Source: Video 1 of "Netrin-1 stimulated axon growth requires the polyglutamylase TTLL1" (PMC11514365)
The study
The authors culture primary cortical neurons from newborn mice (P0 to P4), add the guidance cue Netrin-1, and examine axon growth, tubulin polyglutamylation (glutamate chains added to tubulin tails) and microtubule-associated proteins.

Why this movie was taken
It is cited with the live imaging of GFP-CSAP, a protein that localizes to polyglutamylated microtubules and serves as a live reporter of them. Neurons were co-nucleofected with GFP-CSAP and the membrane marker MyrTdTomato and imaged after about 24 h in culture on a Zeiss 900 microscope. Netrin-1 was used at 500 ng/mL. The paper measures the soma end of the axon, its middle, its growth cone end and the growth cone. One panel, inverted grey: darker means more signal. There is no caption, so which marker is shown is unsure, as is when or whether Netrin-1 is added. The methods give images every 10 min for 30 min before and after Netrin-1, which does not fit 50 frames; frame interval and scale are unknown.

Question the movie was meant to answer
Does the reporter signal in the neuron change around Netrin-1 addition, and if so where and when?

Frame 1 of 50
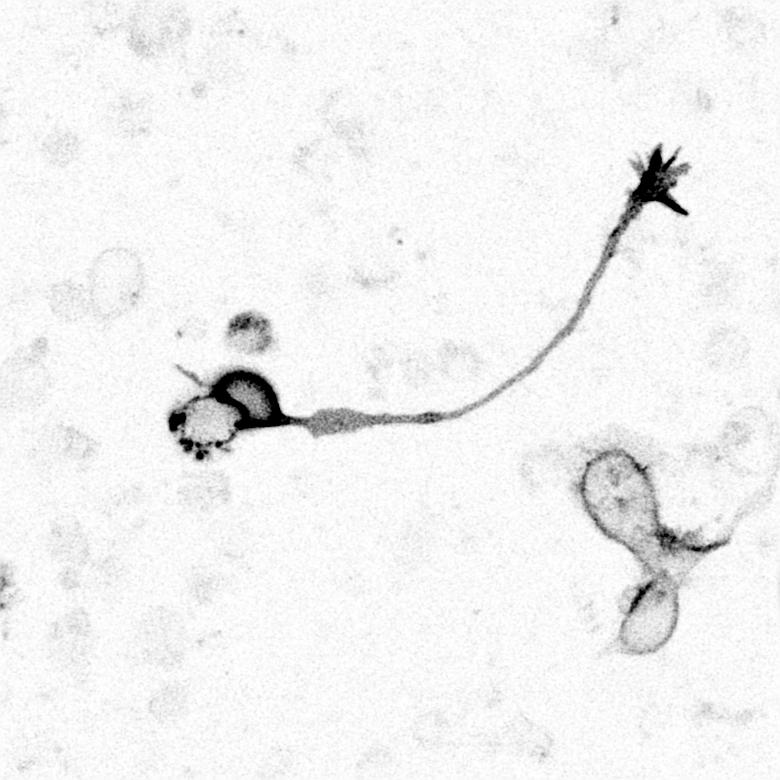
A young cortical neuron, about a day in culture, has already polarized: its soma has sent out one long, unbranched axon that ends in a spread growth cone. The axon shaft is held up by bundled microtubules, which carry cargo outward. At the tip, actin drives finger-like filopodia and thin lamellae, while microtubules enter the centre and some probe the periphery. In other work, Netrin-1 binds receptors such as DCC on the growth cone and reshapes both polymers. Polyglutamylation of tubulin tails tunes which motors, severing enzymes and associated proteins bind, so the experiment asks whether Netrin-1 alters that mark, and whether near the soma, along the shaft or at the tip.

Here the growth cone is splayed into several stout projections, a form typical of an exploring tip. It carries far more signal than the slender shaft, which widens into a swelling just beyond the soma. The signal also outlines the cell body and the neighbouring cells and fills the projections. That fits a membrane marker better than a reporter of microtubules, which should favour the shaft, though thickness also adds signal and the marker remains unsure. The round, bead-rimmed body against the soma may be a second, perhaps unhealthy, cell. One frame cannot show whether the axon is advancing or has met Netrin-1.

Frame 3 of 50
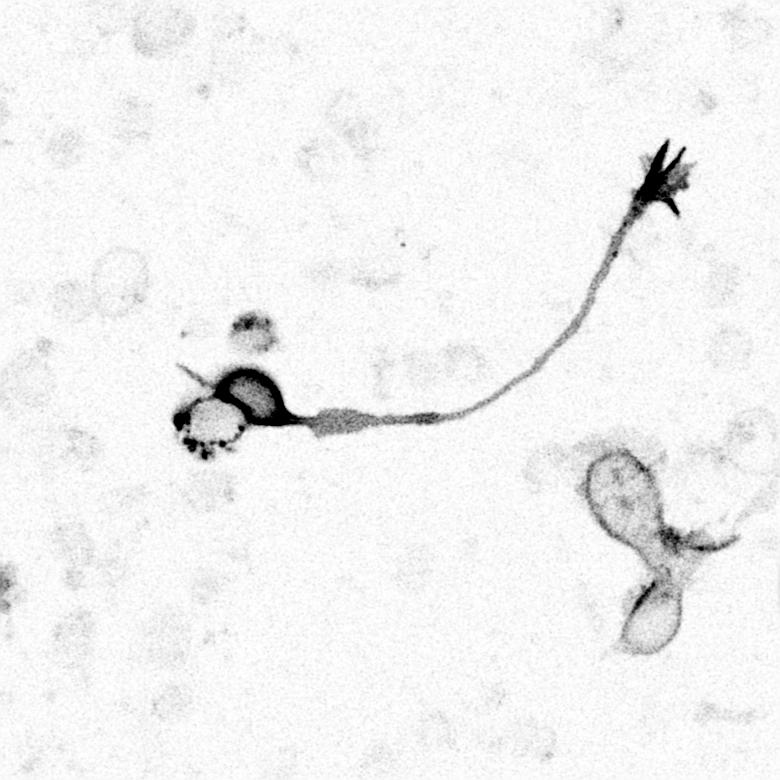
The growth cone is remodelling its edge while the rest of the neuron holds still. The projection pointing sideways and back toward the shaft has shortened, while the two forward ones have become narrower and more distinct, the longest reaching slightly farther. A paler, web-like sheet lies beside them, probably thin lamella. Filopodia that extend and shrink independently are usual for an exploring tip: in other growth cones, actin polymerizing at the front competes with retrograde flow that pulls filaments back, and adhesion helps decide which projections survive.

The axon has not clearly lengthened. Soma, shaft and neighbouring cells all shifted together, which is stage drift, and only a small forward reach of the tip remains. The swelling near the soma keeps its shape and signal, and the small bulge farther along only changes outline briefly. Neither shaft nor growth cone shows a clear rise in signal, so nothing yet points to a Netrin-1 response; turnover like this can occur without added cue.

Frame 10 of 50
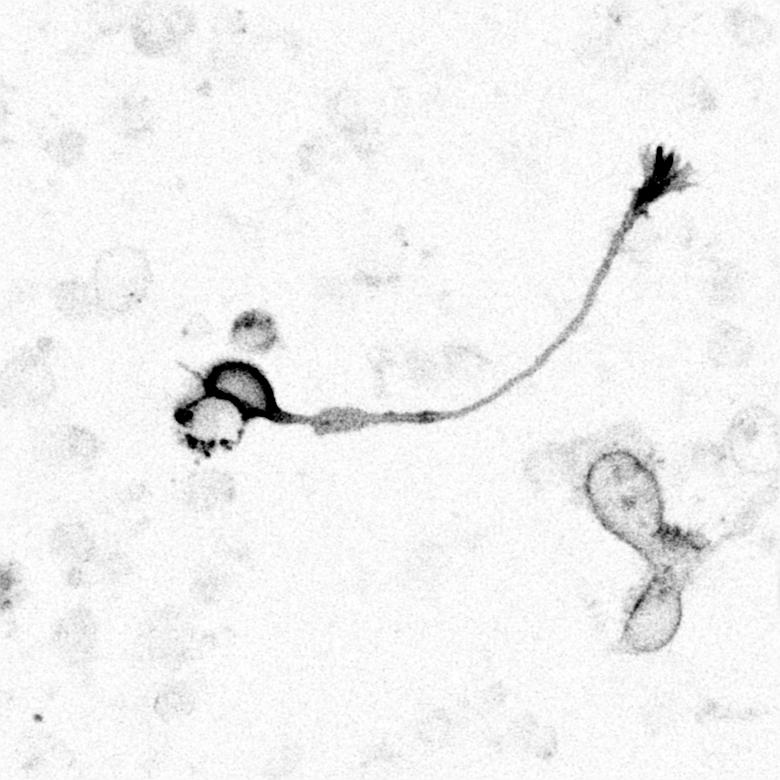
The soma shifts slowly away from its axon while the growth cone, after a brief forward push, draws its front back. The cell body creeps backward over the round body beside it by about one shaft width, while the round body and the axonal swelling barely move, so this is not drift. The proximal axon is thinner and fainter where it leaves the soma, probably because it is being stretched, though less membrane in the focal plane could contribute. Pull through the short process opposite, or actomyosin contraction of a loosely attached soma, could drive this; the movie cannot separate them.

At the tip, the sideways and backward projection is withdrawn, leaving a compact, forward-facing fan with a pale fringe. The leading edge also retreats by about one shaft width, probably as the dense arms lose adhesion. A neighbouring cell has pulled in a curved process too, so retraction is not unique to this neuron.

On the proximal shaft, part of the small bulge's signal spreads back toward the swelling and briefly forms a second bulge, then fades. Cargo or cytoplasm may be moving rearward there. The rest of the shaft shows no lasting rise, so there is no evidence of a reporter response.

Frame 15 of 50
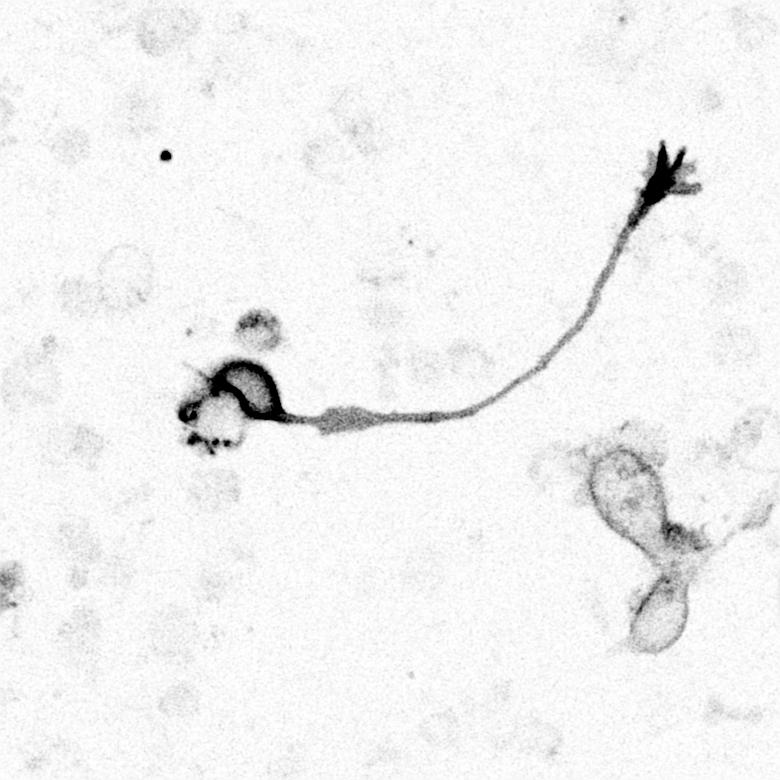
The growth cone passes from consolidation back to exploration. Its fan first gathers into one dominant forward projection, then splays again into two stout forward projections and a shorter one to the side, with the pale fringe between them reduced. Actin bundles probably refill these arms as the thin lamella folds back between them. The tip recovers only part of the ground it had just lost, so this is still mostly reshaping.

The neck behind the growth cone thickens and carries more signal, while the bulge nearer the soma flattens. Membrane and cytoplasm may be gathering toward the tip, but I cannot trace material moving between them. The swelling and most of the shaft brighten too, from a low point shared at the start of this interval, which a small return of focus could produce. With a thicker neck adding signal of its own, this is weak evidence for increased polyglutamylation.

The soma's backward creep has paused, as its distance to the axonal swelling holds steady. Its lower border becomes thicker and more curved against the round body, and its rear edge draws in slightly, exposing more of the short process. Changing contact or cortical tension could explain this.

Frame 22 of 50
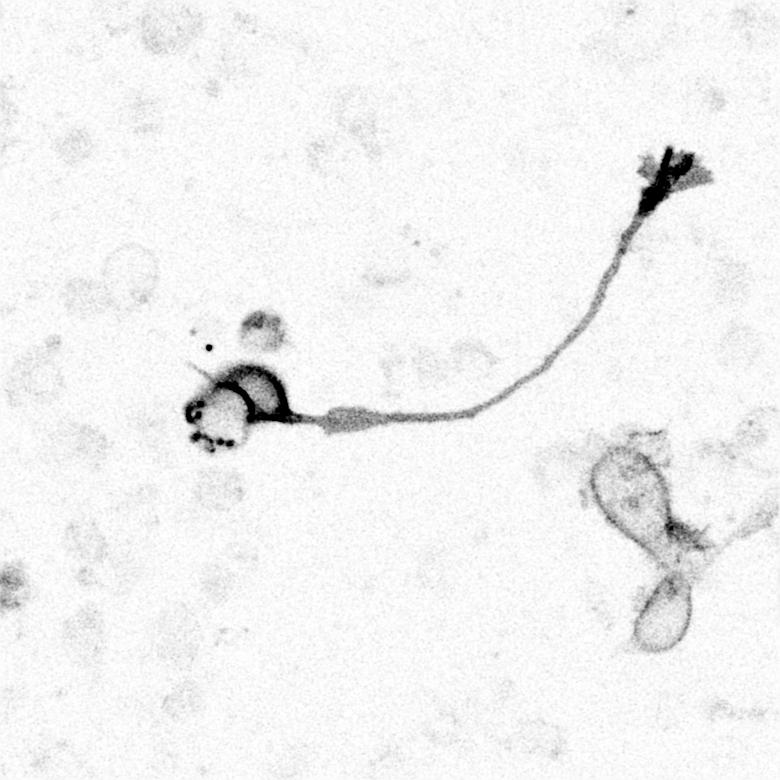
The growth cone swings back from separate arms to a spread fan. Thin lamella refills the spaces around its stout arms, first on one flank and then broadly across the side where the short projection had been, while the dense arms persist as ribs within it. Branched actin assembly probably fills the sheet, with bundled actin in the ribs. The forward tips gain no ground after drift and may sit slightly back, so the cone widens without axon outgrowth.

The thickened neck behind it slims again, and the small bulge on the proximal shaft disappears. This reversal weakens any reading of the earlier neck signal as lasting polyglutamylation, and shaft signal does not rise otherwise.

The soma keeps its position relative to the axonal swelling but settles into a crescent, its lower border now following the round body as a smooth arc. The soma is probably moulding around this neighbour through adhesion or cortical tension, although one could also overlie the other.

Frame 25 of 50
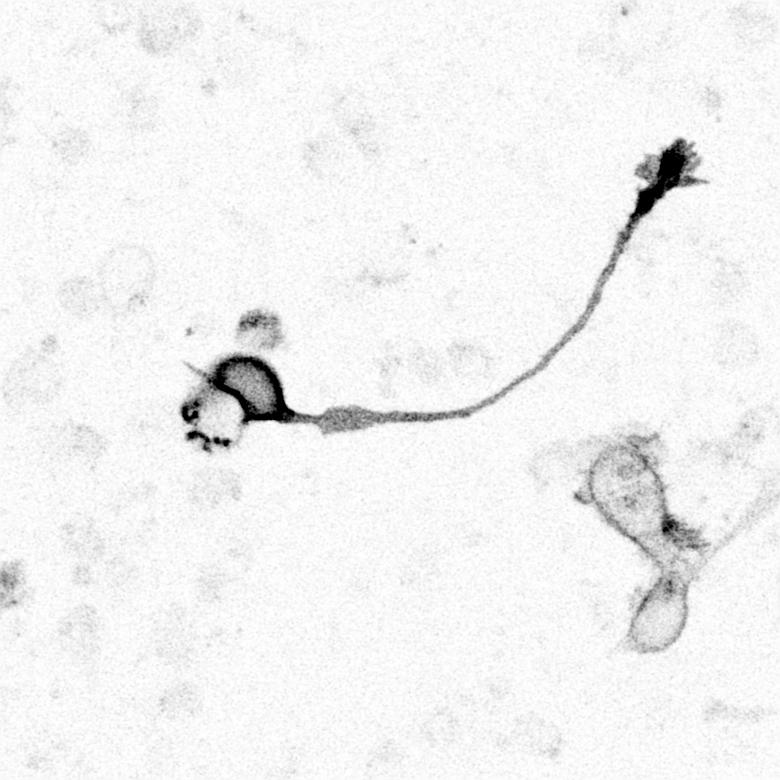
The growth cone draws its spread fan back in and pushes forward from its middle. The separate dense arms merge into one thick core, and the broad lamella on one flank shrinks to a narrow spike, leaving short, ragged protrusions around the front. The leading edge reaches modestly beyond its former position once drift is allowed for. Lamella probably folds back or loses adhesion as cytoplasm and membrane gather along the favoured axis. In other growth cones, such consolidation can precede new axon shaft, but no added shaft is evident yet.

The soma rounds up beside its neighbour: its free side domes outward, its rear overlap with the round body clears, and their shared border straightens into a shallow S. Cortical tension probably helps, though a small focus change could contribute. The crescent I described was therefore a transient shape, not a settled one.

The shaft and swelling show no clear rise in signal. The darker tip probably reflects merged, thicker arms, so it is not evidence of more polyglutamylation.

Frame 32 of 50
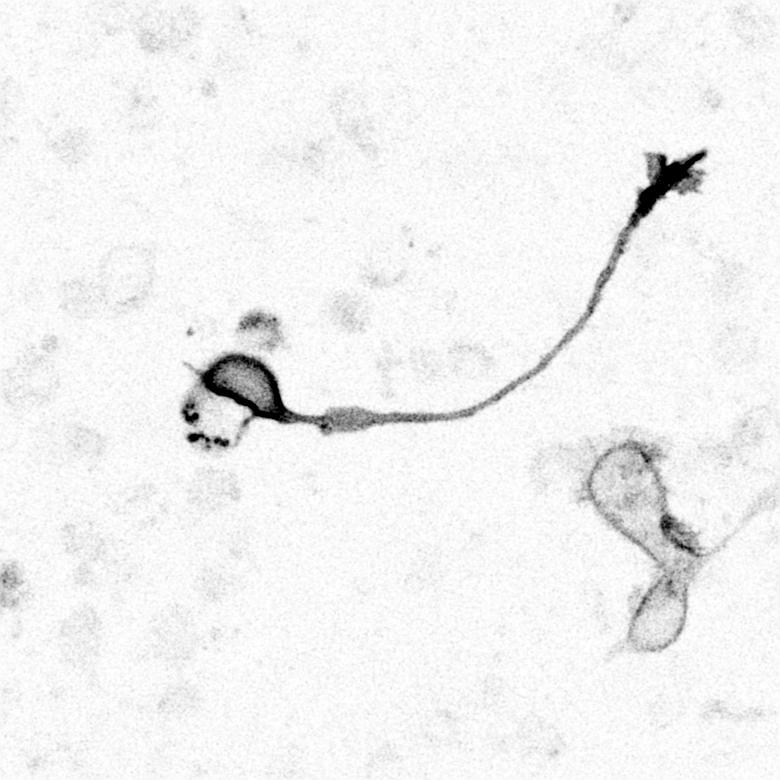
The growth cone swings its leading axis sideways instead of extending it. Its ragged fan persists first, then the dense core forms a stout, spear-like arm angled away from the earlier heading, with thin lamella beside it and a blunt projection opposite. Its reach barely changes, so the modest forward gain was exploratory and has not become new shaft. Actin bundles probably stiffen the arm while unequal adhesion lets the former front withdraw.

The soma flattens and tapers backward over its neighbour, and the thick foot beside the axon thins, probably through altered contact or tension. The neighbouring neuron's brush-like protrusions draw together gradually, while small protrusions form on its opposite flank. Nothing jumps across the field at any step, so there is no visible sign of a medium change.

The axon shaft beyond the proximal stretch now carries more signal, roughly a sixth above the level at the start of this interval for most of these frames, easing at the last one. The shaft does not widen and the neighbours do not brighten to match. More labelled membrane, more reporter on microtubules or a small focus shift could each produce this. A dense spot also appears at the soma-side edge of the axonal swelling, possibly a vesicle cluster.

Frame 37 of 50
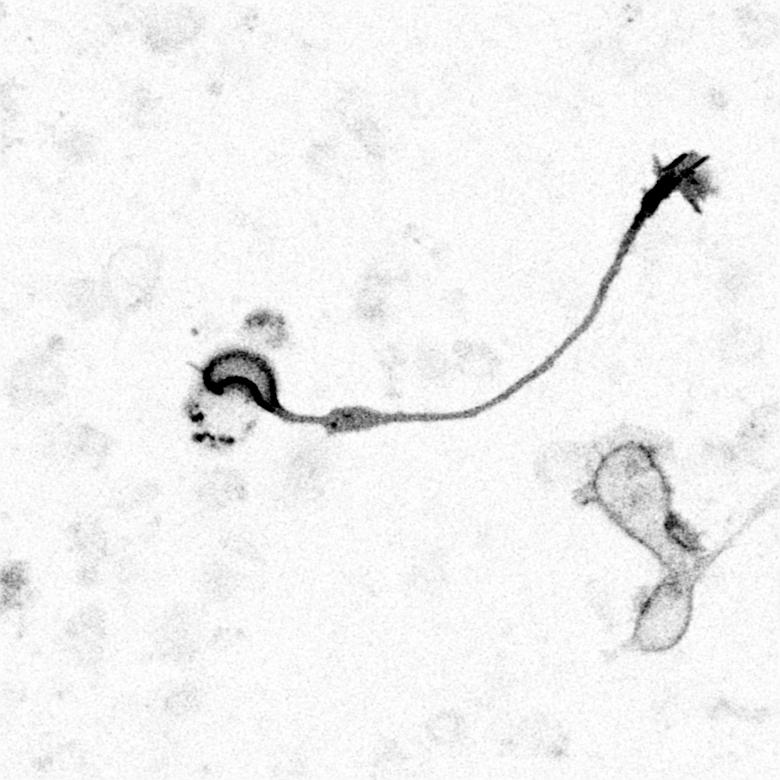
The soma bends into a hook-like crescent around the round body. Its lower border, nearly straight at first, arches inward step by step and deepens most over the last few frames, so this is gradual reshaping rather than a jolt. The soma also draws back from the stationary axonal swelling, by nearly a shaft width, leaving a longer, thinner neck between them, so its backward creep resumes modestly. Cortical actomyosin tension and adhesion to the round body probably drive both, though a focus change could exaggerate the curve. The thick signal along the concave border could be folded or edge-on membrane, or cytoplasm squeezed beside the nucleus, so it does not settle which marker is shown.

The growth cone reopens from its spear-like arm into a ribbed fan: lamella spreads on one flank, then several thin spikes project from it. Actin probably refills the sheet and bundles again, but the leading edge gains no ground and sits slightly back.

Inside the swelling, the dense spot becomes sharper, moves inward from the soma-side edge, and fainter spots join it. These are probably vesicles or other organelles pausing in a wide part of the axon. The shaft keeps its raised signal after a brief dip, and its distal end becomes a little denser without widening.

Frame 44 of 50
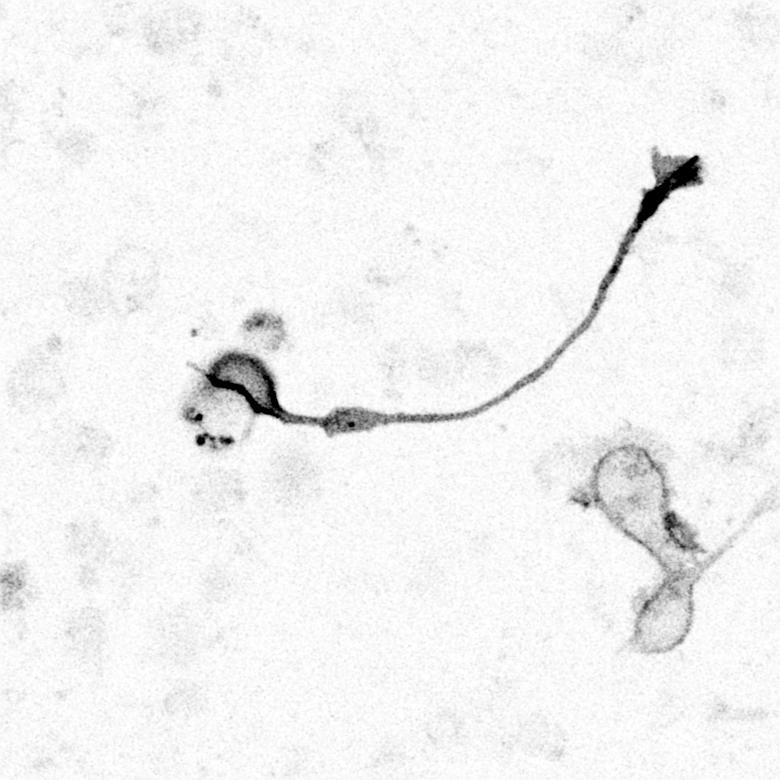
The growth cone switches its exploring edge from one flank to the other. The lamella and thin spikes on the earlier flank fold into stout arms, then into a dense core, while a smooth triangular lamella opens opposite. Local actin assembly and adhesion have probably shifted sides. The tip gains no ground and sits slightly back, so exploration still yields no outgrowth.

The distal shaft just behind the growth cone becomes denser and patchier over several frames, while the proximal shaft stays nearly unchanged. The axon does not thicken there, so added width is not the cause. Labelled membrane or cargo gathering behind the cone, or more reporter on its microtubules, could explain it; without the marker's identity or the time of cue addition, it cannot be called increased polyglutamylation.

The dense spot in the swelling creeps on, from near its soma side to its middle, and late in the interval a denser patch of mid-shaft also starts moving toward the tip. Both fit slow outward transport, though the cargo is unknown.

The soma unbends from its hook: its concave border relaxes gradually into a shallow S and its rear end thins over the round body, while its distance from the swelling barely changes. Changing cortical tension or contact is likely, with focus a possible contributor.

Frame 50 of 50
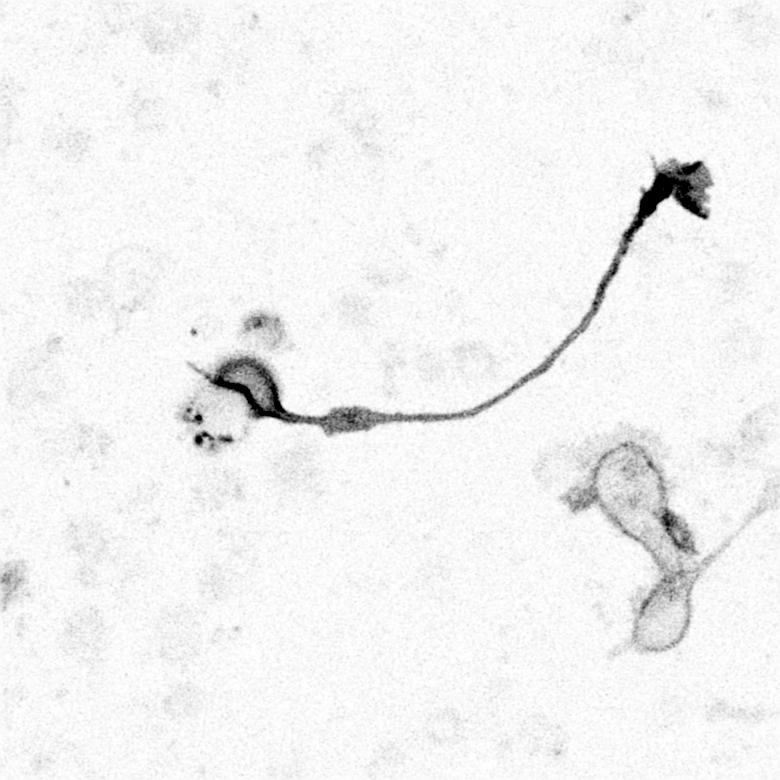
The growth cone swings its exploring edge back to the other flank, so the last switch was only one turn of a cycle. The triangular lamella shrinks to a thin spike while the core gathers into a dense forward arm. A thin projection then emerges on the opposite flank, and within two frames a broad ribbed sheet opens there. Actin assembly and adhesion have probably shifted sides again. The neck stays in place and the front turns sideways, so the axon explores a new side without new shaft. A neighbouring cell also enlarges a flank protrusion.

The soma edges slightly toward its axon, thickening the neck and exposing more of its rear process. Reduced rearward pull or renewed axonal tension could explain this.

The distal shaft remains dense and patchy, and the rise now reaches farther back along the middle of the axon, where a denser patch keeps moving toward the tip; the stretch just beyond the swelling stays level. The shaft gets no wider, so thickness does not explain the gradient, though membrane, cargo or microtubule-bound reporter all could. The spots in the swelling break up into finer grains. With the marker and cue timing unknown, this movie shows growth cone turnover and a denser axon but does not establish a polyglutamylation response to Netrin-1.

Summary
A young cortical neuron keeps its axon in place while both ends reshape. In such neurons, microtubules support the shaft and carry cargo, while actin assembly and adhesion shape the growth cone. Here the cone starts as splayed arms (frame 1), draws back into a compact fan (frame 10), splays again (frame 15), spreads lamella (frame 22) and gathers into a forward core (frame 25). It then turns into a sideways spear (frame 32) and reopens as a ribbed fan (frame 37). Its exploring edge switches flank by frame 44 and returns by frame 50. The tip moves to and fro by about a shaft width, and the axon gains no clear length.

The soma creeps back from the stationary axonal swelling by frame 10, rounds up by frame 25, bends into a hook around the neighbouring round body at frame 37, then relaxes and edges slightly toward the axon by frame 50. Cortical tension and adhesion probably drive this. A small bulge on the proximal shaft sends signal rearward, then vanishes by frame 22. Dense spots enter the swelling from frame 32. Frame interval is unknown, so I cannot give rates.

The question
The movie answers this only in part. Axonal signal rises gradually, clearly from about frame 28: by frames 48 to 50 it is roughly 35 to 60% above frames 1 to 3 along the middle and distal shaft, and about a quarter higher in the swelling. The distal end rises further from about frame 37. Just beyond the swelling, signal falls as the bulge is lost. The shaft does not widen and the neighbouring cells do not brighten, so neither thickness nor a general brightness change explains the rise; a small focus change remains possible. The soma rim and growth cone core are saturated, so changes there cannot be read. Outlined cell bodies and filled lamellae suggest the membrane marker, but do not exclude GFP-CSAP. No frame shows a field-wide jump that would mark Netrin-1 addition. The companion movie shows the same neuron and probably follows this one: the neighbour's flank protrusion and the cone's side spike persist into it, and the shaft is denser still relative to neighbours. This movie may therefore be the half before the cue, though nothing labels it so. Its rise cannot be tied to Netrin-1 or polyglutamylation, and if it is the baseline, it warns that shaft signal was already climbing.

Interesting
First, the growth cone alternates its exploring flank without advancing (frames 32 to 50). Actin assembly and adhesion may compete between sides while the core fails to consolidate. The alternation is clear, the mechanism a guess. Imaging actin, microtubule tips and adhesions together, with and without Netrin-1, would test it.

Second, dense material moves within the axon as its signal rises. A spot creeps from the soma side of the swelling to its middle (frames 32 to 44), and a denser patch of mid-shaft travels toward the tip (about frames 41 to 48). Outward transport may be loading the distal shaft. The movements are visible, the link to the rise a guess. Imaging both markers with a vesicle label, and their ratio along the axon, would test it.

Third, the soma moves and bends while the axonal swelling stays put (frames 1 to 10, 25 to 50). The swelling may be an adhesion site that shields the shaft from somatic pulling. I am confident of the movement but not of anchoring, and focus may exaggerate the bending. Z-stacks, adhesion imaging and myosin II inhibition would help.

